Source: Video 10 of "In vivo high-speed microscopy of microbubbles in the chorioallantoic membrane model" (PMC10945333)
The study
The authors inject Definity lipid-shelled microbubbles into the veins of living duck embryos grown outside the shell (days 11-13). They expose chorioallantoic membrane vessels to focused ultrasound and film how bubbles, vessel walls and blood respond.

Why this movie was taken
It shows one vessel around the time of sonication; a companion movie shows it 1 min later. Brightfield, single panel, no fluorescent label; the vessel has a visible boundary with red blood cells inside. The study uses one 5 ms pulse at about 1 MHz; the pressure for this movie is not stated. The printed clock runs from -5.0 to +15.1 ms; zero is probably pulse onset. The legend names a 60 frames/s camera, but the millisecond clock suggests the high-speed camera (10,000 frames/s, 2 µs shutter, 40x objective in the methods). No scale bar is visible in the frames supplied.

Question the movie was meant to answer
Do the vessel, its contents and the blood flow change around an ultrasound pulse, and if so when, where and for how long?

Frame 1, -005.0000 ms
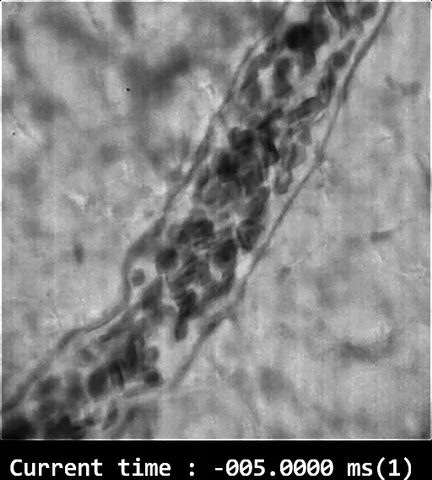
This is a small vessel of the duck chorioallantoic membrane, the embryo's breathing organ, where blood exchanges gases through the shell. A thin endothelium, in such young vessels usually with sparse mural support, holds plasma and red cells that in birds are nucleated, flexible ovals. The heart normally drives these cells along, and lipid-shelled bubbles a few micrometres across ride with them. Ultrasound should make the bubbles expand and collapse, pushing and pulling on nearby cells and endothelium. The experiment asks whether that deforms or breaches the wall, or disturbs flow.

Five milliseconds before the probable pulse onset, the vessel is filled with blood and its barrier looks largely intact. Two thin wall lines enclose crowded red cells, some seen as discs and others as narrow profiles, as expected of flattened cells tumbling at different angles. The lumen spans roughly four or five cell lengths, with clearer plasma beside parts of the wall. One wall bulges into a pocket holding a single rounded cell, perhaps sheltered from the main stream. Near the lower end the opposite wall becomes hard to follow, probably at a branch or out of focus; with no baseline, I would not call it injury. No bubble can be identified with confidence, and one frame cannot show flow.

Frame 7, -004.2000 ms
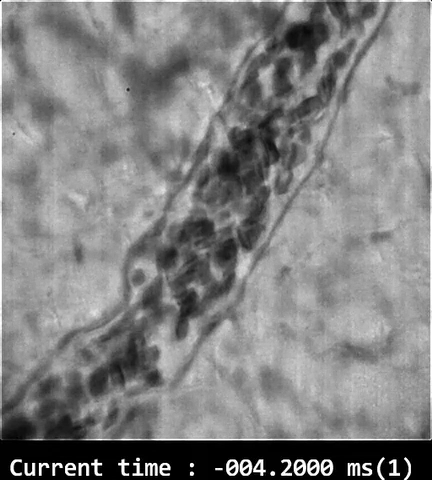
The blood is already creeping through the vessel at an ordinary perfusion speed. Over 0.8 ms red cells along the visible lumen edge toward the upper end by roughly one twenty-fifth of a cell length, easy to miss by eye, while both wall lines hold their course. If the cells are about 10 µm long, typical of bird red cells, that is about 0.5 mm/s, reasonable for a small vessel. The cells keep their neighbours, tilts and outlines, so they travel together. The lone rounded cell in the pocket does not clearly move with them, as expected of a cell out of the main stream.

The embryo's heart probably beats every few hundred milliseconds, so even the whole movie covers only a small part of one beat, and pulsation should contribute little here. This slow, steady drift is therefore a useful baseline: an abrupt shift of cells or wall within a fraction of a millisecond after zero would be hard to attribute to the heartbeat. No bubble activity is visible yet.

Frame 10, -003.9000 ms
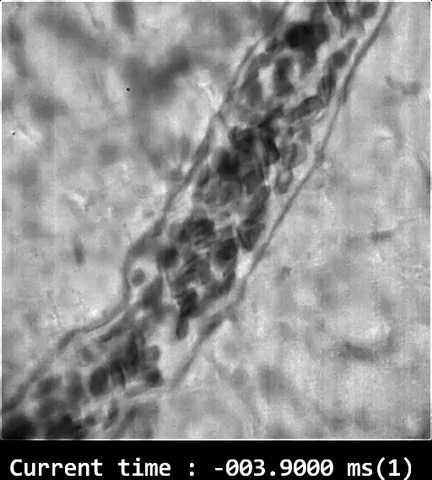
The blood keeps creeping at its baseline pace. Through this further 0.3 ms the red cells shift by only about a fiftieth of their length, close to the limit of detection, but in the same direction as before, toward the upper end. They keep their tilts and outlines, the lone cell stays in its pocket, and both wall lines hold their course. Blood and stroma brighten together by about a seventh, so this is lamp flicker rather than plasma leaking into the tissue.

The baseline now covers 1.1 ms. The endothelium and the packed cells show slow transport but no spontaneous jolts on the scale of single frames, which come about every 0.125 ms. Forces from an oscillating bubble would act within microseconds, so any push on cells or wall large enough to see should appear between one frame and the next. Nothing of that kind is visible, as expected before the pulse.

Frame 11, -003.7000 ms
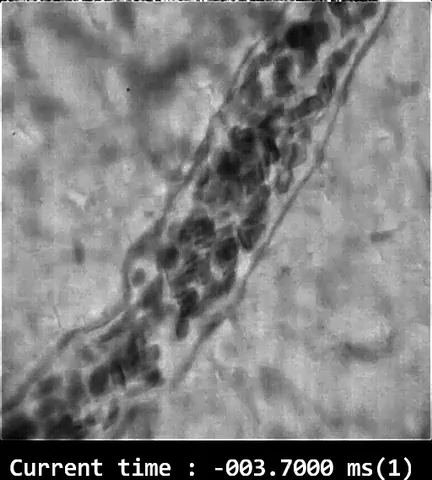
The perfusion continues, now across 1.3 ms of recorded baseline. This 0.2 ms step is too short to show it alone, but since the first frame the red cells have advanced toward the upper end by about a sixteenth of a cell length, at a steady pace near 0.5 mm/s if they are 10 µm long. The row angled toward the wall in the upper vessel keeps its tilt, and the endothelial lines keep their spacing and small kinks. Blood and stroma both return to their earlier brightness, so the flicker was brief and affected the whole field, which rules against escaped plasma as its source.

One profile in the plasma-rich margin has a pale centre and a darker rim. It is probably a tilted red cell, although a bubble cannot be excluded from shape alone. A gas bubble should respond to the pulse by changing size within microseconds, while a red cell would at most be pushed or bent, so its behaviour after zero may help decide.

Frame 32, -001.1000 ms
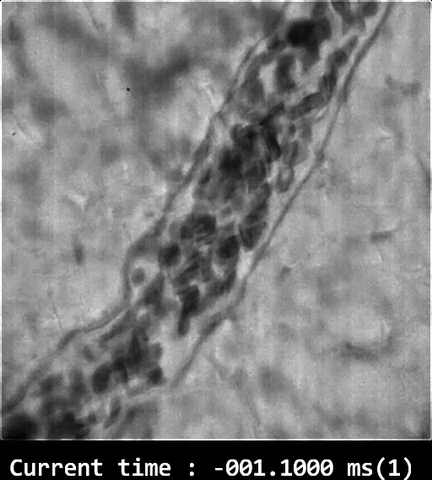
The blood goes on flowing steadily: over these 2.6 ms, red cells along the whole visible lumen creep toward the upper end by roughly an eighth of a cell length, while the wall lines stay fixed. The large round cell beside the pocket, the dark, tailed cell near the lower wall gap and the cells in the upper and lower vessel all move at nearly the same pace, as a packed column would.

If the cells are about 10 µm long, they move at very roughly 0.5 mm/s, a plausible speed for a small vessel. The drift has kept this pace since the first frame and shows no jolt before the probable pulse onset, so it is probably ordinary heart-driven perfusion.

The lone cell in the pocket moves only about a sixth as far, which supports its being sheltered or lightly stuck. The pale-centred profile near the opposite wall advances at about 60% of the central speed, as expected where drag from the wall slows plasma. No bubble activity or wall deformation is visible, so any later reversal or sudden surge can be judged against this uniform forward flow.

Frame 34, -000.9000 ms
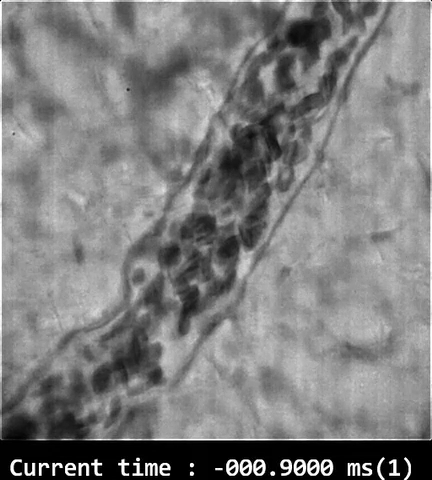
The vessel shows no visible change over this 0.2 ms. The large round cell beside the pocket, the lone cell inside it and the dark, tailed cell near the lower wall gap all keep their places and shapes, and the endothelial lines hold their course. This fits the slow perfusion already seen: at that pace a red cell would advance only about a hundredth of its length, too little to detect. Blood has therefore not sped up noticeably, but this interval alone cannot show whether it is still moving.

The upper edge of the pocket is a broad grey band rather than a thin line, and it also stays put. It may be the thicker, nucleus-bearing part of an endothelial cell, or a blood cell lying against the wall; without a label I cannot tell. With 0.9 ms left before the probable pulse onset, no bubble activity or wall deformation is visible.

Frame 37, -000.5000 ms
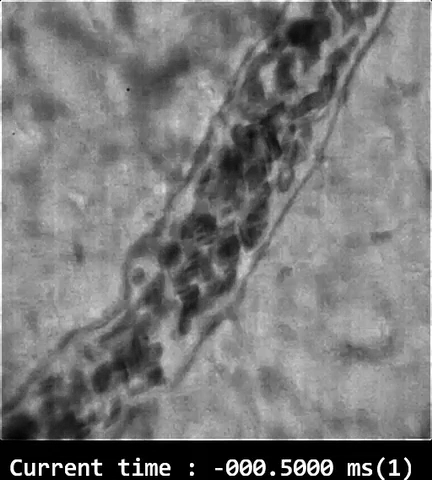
The vessel stays in its quiet pre-pulse state, with no visible change in the wall or in the arrangement of the blood over this 0.4 ms. The red cells keep their neighbours, tilts and outlines, and the lone cell remains in its pocket. Any shift of the large round cell beside the pocket is too small to trust. At the slow perfusion estimated earlier, it would advance only about a fiftieth of its length, so continued flow is likely but not shown here.

The wall opposite the pocket keeps its line, and the wedge of clear plasma beside it neither widens nor closes, so nothing is pressing the endothelium outward or drawing it in. The tissue beyond changes in brightness and grain without its structures moving, probably an illumination or compression effect and not leakage. The pale-centred profile keeps its size, which does not settle whether it is a cell or a bubble, since an undriven bubble would also look steady.

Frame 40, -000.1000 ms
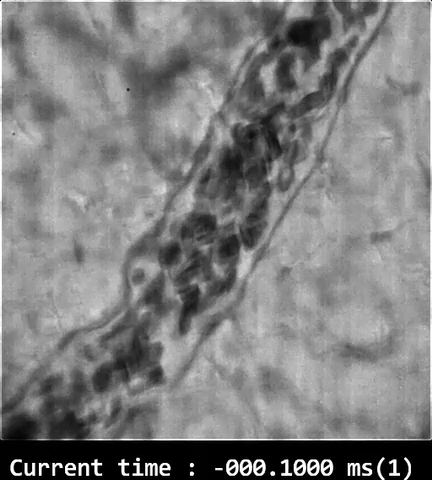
The vessel reaches the last 0.1 ms before the probable pulse onset with its wall and blood unchanged. Over this 0.4 ms the red cells keep their neighbours and outlines, the lone cell stays in its pocket, and the plasma wedge along the opposite wall keeps its width. The pale-centred profile also holds its size, so no bubble is visibly swelling or collapsing. The slow perfusion seen earlier would be too small to detect here.

Thin threads now stand out in the stroma beside the lower vessel. They are probably matrix fibres or fine cell processes that were there all along: they sharpen together with texture across the whole tissue, which points to a compression refresh, and neither they nor the nearby endothelium move. I would not read them as cracks or leakage tracks. This gives the reference state: a filled vessel with no new wall damage visible, against which any later displacement can be measured.

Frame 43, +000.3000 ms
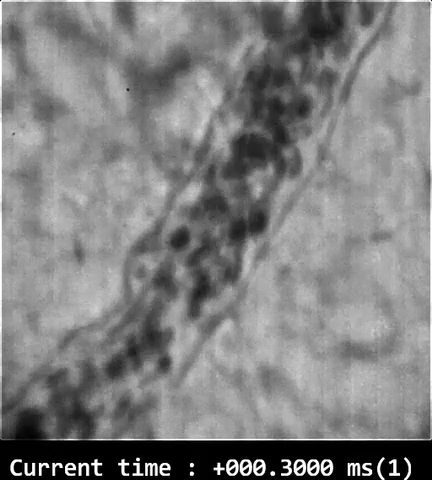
The upper vessel deforms and the blood lurches at the probable pulse onset. By 0.0 ms the upper wall opposite the pocket has been drawn inward by about a quarter of a cell length, and the pocket-side upper wall appears to follow by less. Within another 0.3 ms both have swung back slightly beyond their starting lines. In rat mesentery, bubbles driven by ultrasound pull walls in and push them out (cited in PMC11798480); an unseen bubble near the upper lumen is a plausible cause here, with radiation force or streaming as alternatives.

Red cells of the upper lumen rearrange within one frame, too abruptly to follow, into clustered dark bodies. The large round cell beside the pocket can be tracked: it advances toward the upper end by about three quarters of its length, fastest between 0.0 and 0.1 ms, and nearly stops by 0.3 ms. At 10 µm per cell it averages about 20 mm/s, some forty times the earlier perfusion. The tailed cell and lower column follow. The pocketed cell shifts the same way by about a third of its own width.

Walls and cells blur, so the vessel also moves out of focus and the cells' rounding need not be true deformation. No red cell visibly escapes.

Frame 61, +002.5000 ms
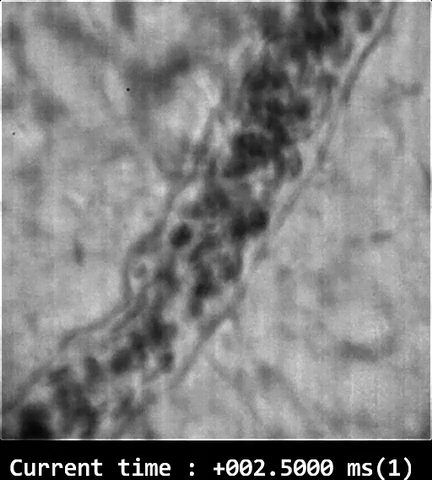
Blood now converges on a widening upper vessel, although the pulse should still be on if it began at zero and lasts 5 ms. Red cells in the lower vessel advance toward the upper end by a further quarter to third of a cell length, mostly before about 1.4 ms, and then fall back to near their pre-pulse pace. At the upper end, cells instead slip backward by up to about a quarter of a cell length, so cells close up from both sides around the crowded group between them.

Meanwhile both upper wall lines ease outward, and the vessel there becomes about 5% wider than before the pulse, while the lower vessel keeps its width. The two observations fit together: a segment that enlarges draws blood in from both ends. A wall first pulled in and then stretched, or a bubble pushing on it out of view, could do this; plasma leaving through a small wall gap could also draw blood in, but nothing here reports leakage.

The pocketed cell and nearby wall hardly move. The cells remain blurred, so the change of focus persists. The pale-centred profile shows no visible oscillation, though a 2 µs exposure every 0.125 ms could not resolve megahertz cycles. No red cell escapes.

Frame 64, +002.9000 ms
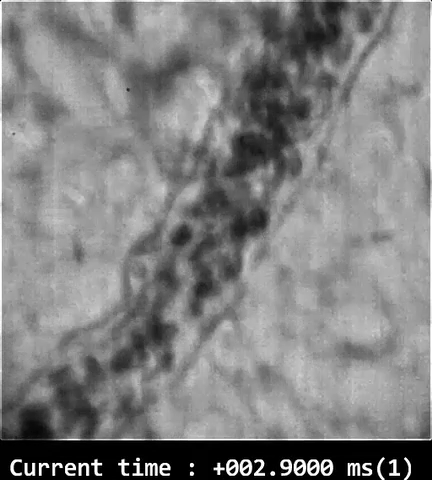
The displaced blood is now holding its new position: over this 0.4 ms the large round cell beside the pocket, the paired dark cells near the opposite wall and the lower column neither advance nor slip back. The lurch has therefore reached a plateau, with any remaining motion too small to see. Ordinary perfusion could continue unseen, since at the earlier pace it would carry a cell only about 0.2 µm.

If the pulse is still on, this plateau fits a steady acoustic load balanced by stretched vessel and tissue, but it would also fit a brief push at onset that simply left the cells in a new place. The probable pulse end near 5 ms should help separate these: a prompt backward shift would favour stored elastic strain.

The wall opposite the pocket looks fainter, but the stroma smooths with it and the adjacent cells stay inside, so this is probably compression, not a breach. No bubble is identifiable.

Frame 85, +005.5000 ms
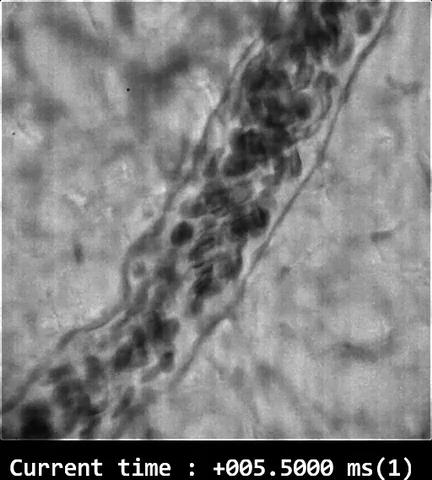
The vessel and surrounding tissue probably spring back into the focal plane as the ultrasound push ends, while the blood stays where it was moved. A slight clearing develops from about 4 ms, but both endothelial lines and the narrow, tilted red-cell profiles in mid-lumen sharpen mainly in a single frame step, between 4.9 and 5.0 ms, as expected if the pulse lasts 5 ms. Recoil along the viewing axis fits best.

In the image plane there is no recoil. The upper vessel keeps its width, about 5% above the pre-pulse value, and its red cells remain packed and dark now that they are in focus, so their rearrangement was real. In mid-lumen, by contrast, the rounding looks largely like defocus.

Until 5.0 ms the mid-lumen and lower cells creep toward the upper end at roughly the pre-pulse pace, about a tenth of a cell length in all, while those at the upper end hardly advance. After 5.0 ms the mid-lumen cells stop, and cells at the upper end slip back slightly. The upper wall near the pocket side can be followed again, and no red cells lie outside it, so no gross rupture is visible; small endothelial gaps could be missed.

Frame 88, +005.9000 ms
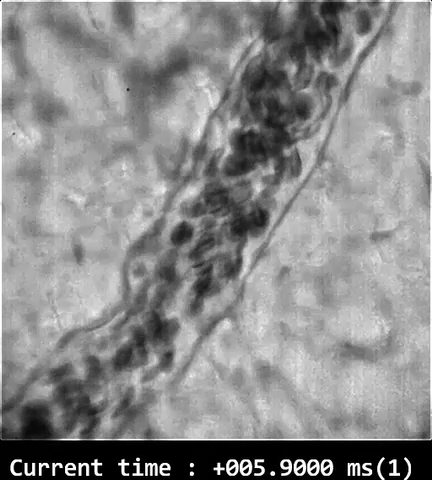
The blood has paused after the pulse. Over these 0.4 ms the endothelial lines keep their course and focus, and the large round cell beside the pocket, the paired dark cells and most of the lower column stay in place. Since 5.0 ms the mid-lumen cells have not advanced measurably, although the pre-pulse pace would have carried them about a twentieth of their length, and cells at the upper end have edged backward by a similar small amount. Perhaps the strained vessel, or the packed cells in its upper part, briefly offsets the heart's driving pressure.

The upper vessel remains widened, and neither wall overshoots or rings, which suggests that viscous tissue and plasma damped the recoil quickly. The narrow, tilted red-cell profiles persist in mid-lumen, which supports defocus as the cause of their earlier rounding. Blood and stroma brighten together in the last frame, as they did before the pulse, so this is lamp flicker rather than plasma leakage. No red cell has escaped, and no bubble can be identified.

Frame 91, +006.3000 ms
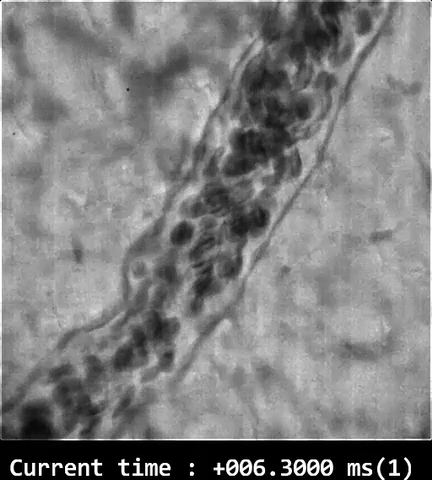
The heart-driven creep is still paused, about 1.3 ms after the expected pulse end. Over this 0.4 ms the large round cell beside the pocket, the paired dark cells and the lower column keep their places. Counting from 5.0 ms, mid-lumen cells have advanced by under a hundredth of a cell length where the pre-pulse pace would give about a sixteenth; only the lowest cells have crept slightly, and those at the upper end have slipped back a little. Neither delayed wall recoil nor a fresh surge is visible, and the upper vessel stays wider than before the pulse.

The cell in the pocket and a rounded cell near the opposite wall show clearer rims without shifting. This is probably an imaging change, since brightness and texture change across the field, and not swelling or a bubble forming.

The stroma loses its brief brightness together with the blood while its structures stay fixed, which further weakens plasma leakage as the cause. Both endothelial lines hold their course and no red cell lies outside them.

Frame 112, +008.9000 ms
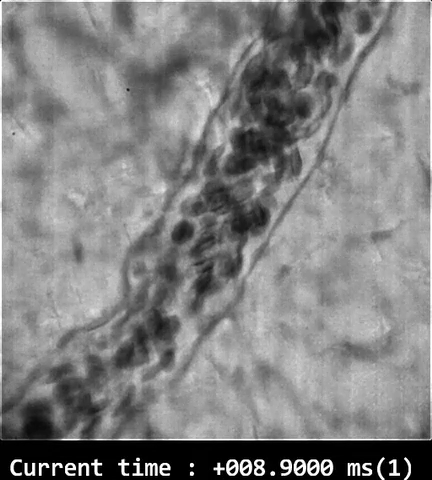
The blood begins to creep forward again, more slowly than before the pulse, so heart-driven perfusion seems to survive. Over these 2.6 ms the large round cell beside the pocket and the mid-lumen cells edge toward the upper end by about a twentieth of a cell length, and the lowest cells by somewhat more, gradually and without a jolt, while the endothelial lines stay fixed. At 10 µm per cell, that is about 0.2 mm/s in mid-lumen and 0.3 mm/s lower down, compared with 0.5 mm/s before the pulse. The crowded upper cells hardly move, perhaps because close packing resists flow in the widened segment. The pocketed cell nearly stays put.

The small backward slip at the upper end ends during this interval, so the lurch has left the cells displaced. Fine threads in the stroma sharpen again without moving the endothelium, resembling those seen before the pulse, so they are unlikely to be new cracks. The lower pocket-side wall fades for a short stretch, but it already did at the start of this interval, and no red cell escapes.

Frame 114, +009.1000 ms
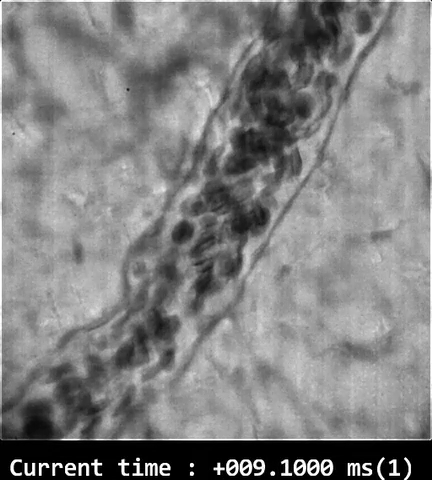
The vessel remains in its settled state about 4 ms after the expected pulse end, with no visible change in blood or wall over this 0.2 ms. The large round cell beside the pocket, the paired dark cells and the lower column keep their places. At the slow creep estimated earlier, a red cell would advance only about a hundredth of its length, so continuing perfusion is neither shown nor excluded; a renewed surge like the one at onset is excluded.

The pocket keeps its shape, and its lone cell remains inside with the same clear plasma around it, so nothing is drawing fluid or cells through that stretch of endothelium fast enough to see. The faint stretch of wall below the pocket neither widens nor lets a red cell out. The surrounding stroma changes only in fine texture, probably from compression, so there is still no sign of leakage or delayed bubble activity.

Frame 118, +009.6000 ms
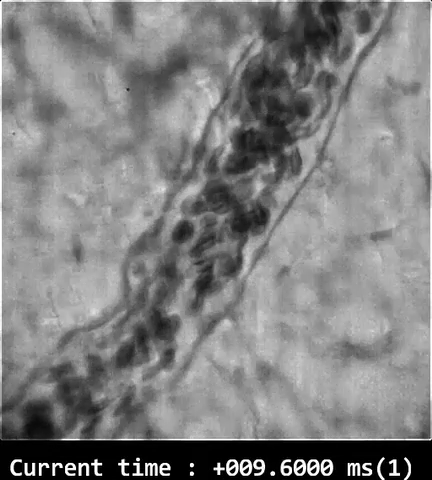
The vessel stays settled, about 4.6 ms after the expected pulse end, with no visible movement of blood or wall over this 0.5 ms. The large round cell beside the pocket, the paired dark cells near the opposite wall and the stack of narrow profiles between them keep their places and tilts. At the slow creep estimated earlier, a red cell would advance only about 0.15 µm, so perfusion can be neither confirmed nor excluded here.

The crowded upper cells neither loosen nor pack more tightly, so there is no sign yet of flow breaking up the cluster or of cells piling up behind it. The stroma beyond the opposite wall brightens and then dims again within about 0.3 ms while its structures and the nearby endothelium stay fixed. This is probably an illumination or compression effect, since leaked plasma could not clear that fast. No red cell lies outside the wall, and no bubble can be identified.

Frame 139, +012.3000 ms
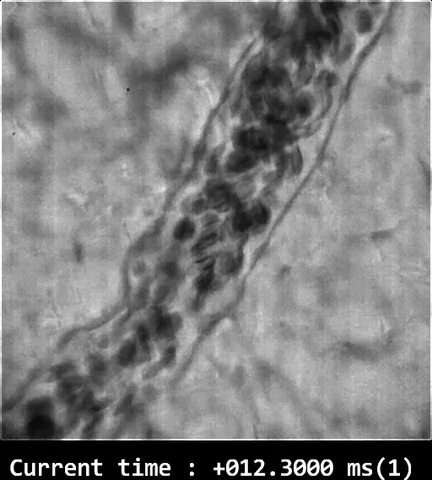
Slow, probably heart-driven perfusion continues and is picking up. Over 2.7 ms the large round cell beside the pocket, the mid-lumen cells and the lower column creep toward the upper end by about a twelfth of a cell length, gradually and without a jolt, while both endothelial lines stay put. At 10 µm per cell, that is roughly 0.3 mm/s, faster than the 0.2 mm/s in mid-lumen earlier but still below the 0.5 mm/s before the pulse.

The crowded upper cells now move as well, at about 0.2 mm/s. Before the pulse they kept pace with the rest, so the lag is new. Blood cannot simply vanish between the faster and slower groups; the wider upper lumen needs less speed to carry the same flow, plasma and cells at other depths may pass the slower group, and the cells behind may be closing up on it slightly. Close packing probably adds drag, but the upper cells are advancing, so there is no complete blockage.

The upper vessel keeps its post-pulse width. The pocketed cell stays sheltered. No red cell escapes, and no bubble can be identified.

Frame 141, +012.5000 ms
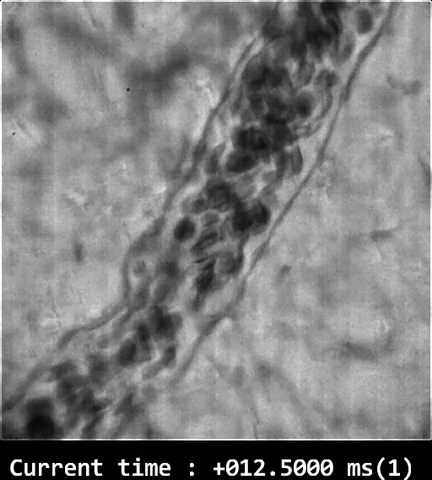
The vessel remains in its settled, slowly perfused state about 7.5 ms after the expected pulse end, with no visible change in blood or wall over this 0.2 ms. The large round cell beside the pocket, the paired dark cells and the lower column keep their places. At the recent 0.3 mm/s, a cell would advance less than 0.1 µm, so continued flow is likely but not shown here.

The stroma beyond the lower wall changes only in fine texture, while the kink in the nearby endothelium and the plasma wedge inside it hold their shape, so fluid leakage is not indicated. Two faint, roughly parallel bands run through this stroma from near the lower wall gap and stay fixed. They could be the walls of a small branch or a deeper capillary out of focus, which would fit my first reading of the gap as a branch, but I see no blood cells moving between them to confirm it.

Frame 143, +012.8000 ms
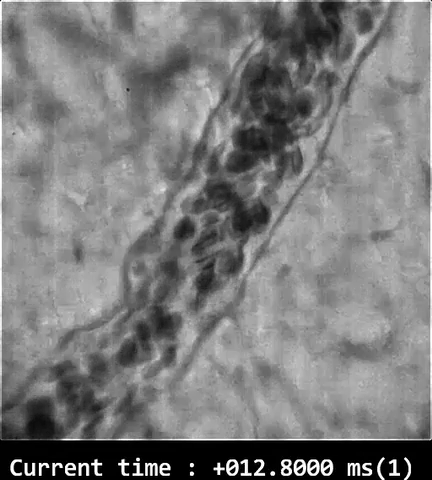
The vessel remains in its settled, probably slowly perfused state about 7.8 ms after the expected pulse end, with no visible movement of blood or wall over this 0.3 ms. The large round cell beside the pocket, the paired dark cells, the narrow profiles between them and the lower column keep their places and tilts. At the recent 0.3 mm/s a red cell would advance only about 0.1 µm, so flow is neither confirmed nor excluded here.

The pocket-side endothelium below the pocket could be followed almost continuously at the start, but a short stretch now fades again. The wall on either side keeps its course and no red cell moves toward the faint stretch. A real breach would not open and reseal within milliseconds without disturbing nearby cells, so this is probably compression, as I suspect for the earlier fading there. The stroma brightens and dims together with the blood within the interval while its structures stay fixed, which again argues against leaked plasma.

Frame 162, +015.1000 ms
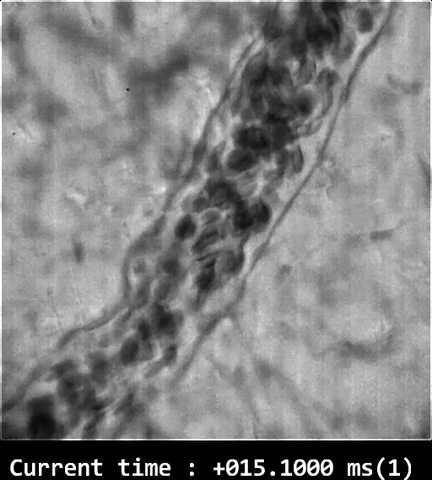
Perfusion continues and is still recovering at the end of the recording, about 10 ms after the expected pulse end. Over 2.3 ms the lower column, the large round cell beside the pocket and the paired dark cells edge toward the upper end by roughly a thirteenth to a tenth of a cell length, without a jolt. At 10 µm per cell, that is about 0.3 to 0.4 mm/s, approaching but not reaching the 0.5 mm/s before the pulse. The crowded upper cells move at about 0.2 to 0.3 mm/s, so they lag but are not stuck. The pocketed cell hardly moves.

The faded endothelium below the pocket is traceable again by 13.1 ms, on the same course and with no cell crossing it, which supports compression over a breach.

Overall, the pulse caused one brief lurch as the upper wall was pulled in and swung out, a shift out of focus that reversed near pulse end, and a pause in flow followed by partial recovery. It left the cells displaced, the upper vessel about 5 to 6% wider and its red cells more tightly packed. No gross rupture, escaping red cell or identifiable bubble appears; small endothelial gaps or delayed leakage cannot be excluded.

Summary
This small vessel of the duck embryo's breathing membrane carries crowded, nucleated red cells inside a thin endothelium. From -5.0 to -0.1 ms the whole column crept toward the upper end at a steady 0.5 mm/s or so (assuming 10 µm cells), probably driven by the heart, while the wall stayed still. By 0.0 ms the upper wall opposite the pocket had been pulled inward by about a quarter of a cell length, and by 0.3 ms both upper walls had swung slightly outward. Mid-lumen and lower cells lurched toward the upper end by about three quarters of a cell length in 0.4 ms, about 20 mm/s. Until roughly 2.5 ms blood then converged on the upper vessel: lower cells advanced, cells at the upper end slipped back, and that segment widened by about 5%. The vessel was out of focus from 0 to 5 ms and sharpened abruptly between 4.9 and 5.0 ms, near the expected pulse end. Flow paused for about 1.3 ms and then recovered gradually, to 0.3 to 0.4 mm/s in most of the lumen by 15.1 ms.

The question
Largely yes. The wall changed in the upper vessel only: a brief inward pull at onset, then a widening of about 5 to 6% that lasted to the end, while the lower vessel kept its width. The contents changed: cells throughout the lumen were displaced and did not return, and the upper lumen became darker and more packed at once and stayed so. Flow changed: a lurch of about 0.3 ms, convergence for about 2 ms, a pause after 5.0 ms and incomplete recovery, with the upper cells slowest. No gross rupture or escaping red cell is visible. The movie cannot show small endothelial gaps, plasma leakage or the bubbles' role, because no bubble is identifiable and there is no bubble-free control. The companion movie, 1 min later and presumably of this vessel, shows a dense dark mass filling a narrower upper lumen and no cell movement relative to the wall over 50 ms; its legend calls this a clot with vasoconstriction and greatly reduced flow. The lasting loss of flow therefore developed after this recording.

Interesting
First, red cells pack into the upper lumen within the first fraction of a millisecond, and the dark mass 1 min later also lies in the upper lumen. Packing and a strained endothelium may have seeded the clot. Confidence is moderate for the coincidence and low for the cause; continuous filming over the minute, with labelled thrombocytes and fibrin, would test it.

Second, the upper wall moves in before it moves out, and blood then enters from both ends. A bubble pulling on and then distending the wall would fit, and in rat mesentery bubbles cause both movements (cited in PMC11798480), but a tilt or depth change of the vessel could contribute. Confidence is fairly high for the widening, which is seen in focus, and moderate for the brief inward pull, seen in blurred frames. Faster imaging at two depths, with and without bubbles, would test it.

Third, focus recovers at pulse end while the widening and the displaced cells remain. The shift along the viewing axis is probably an elastic response to a steady acoustic push, while the widening does not recoil within 10 ms and may be held by packed blood, slow tissue or wall damage. The pocketed cell also ends about half its width nearer the upper end and looks somewhat paler, from tilt, depth or lost haemoglobin. Confidence is moderate; pulses of different length and a membrane-integrity dye would help.

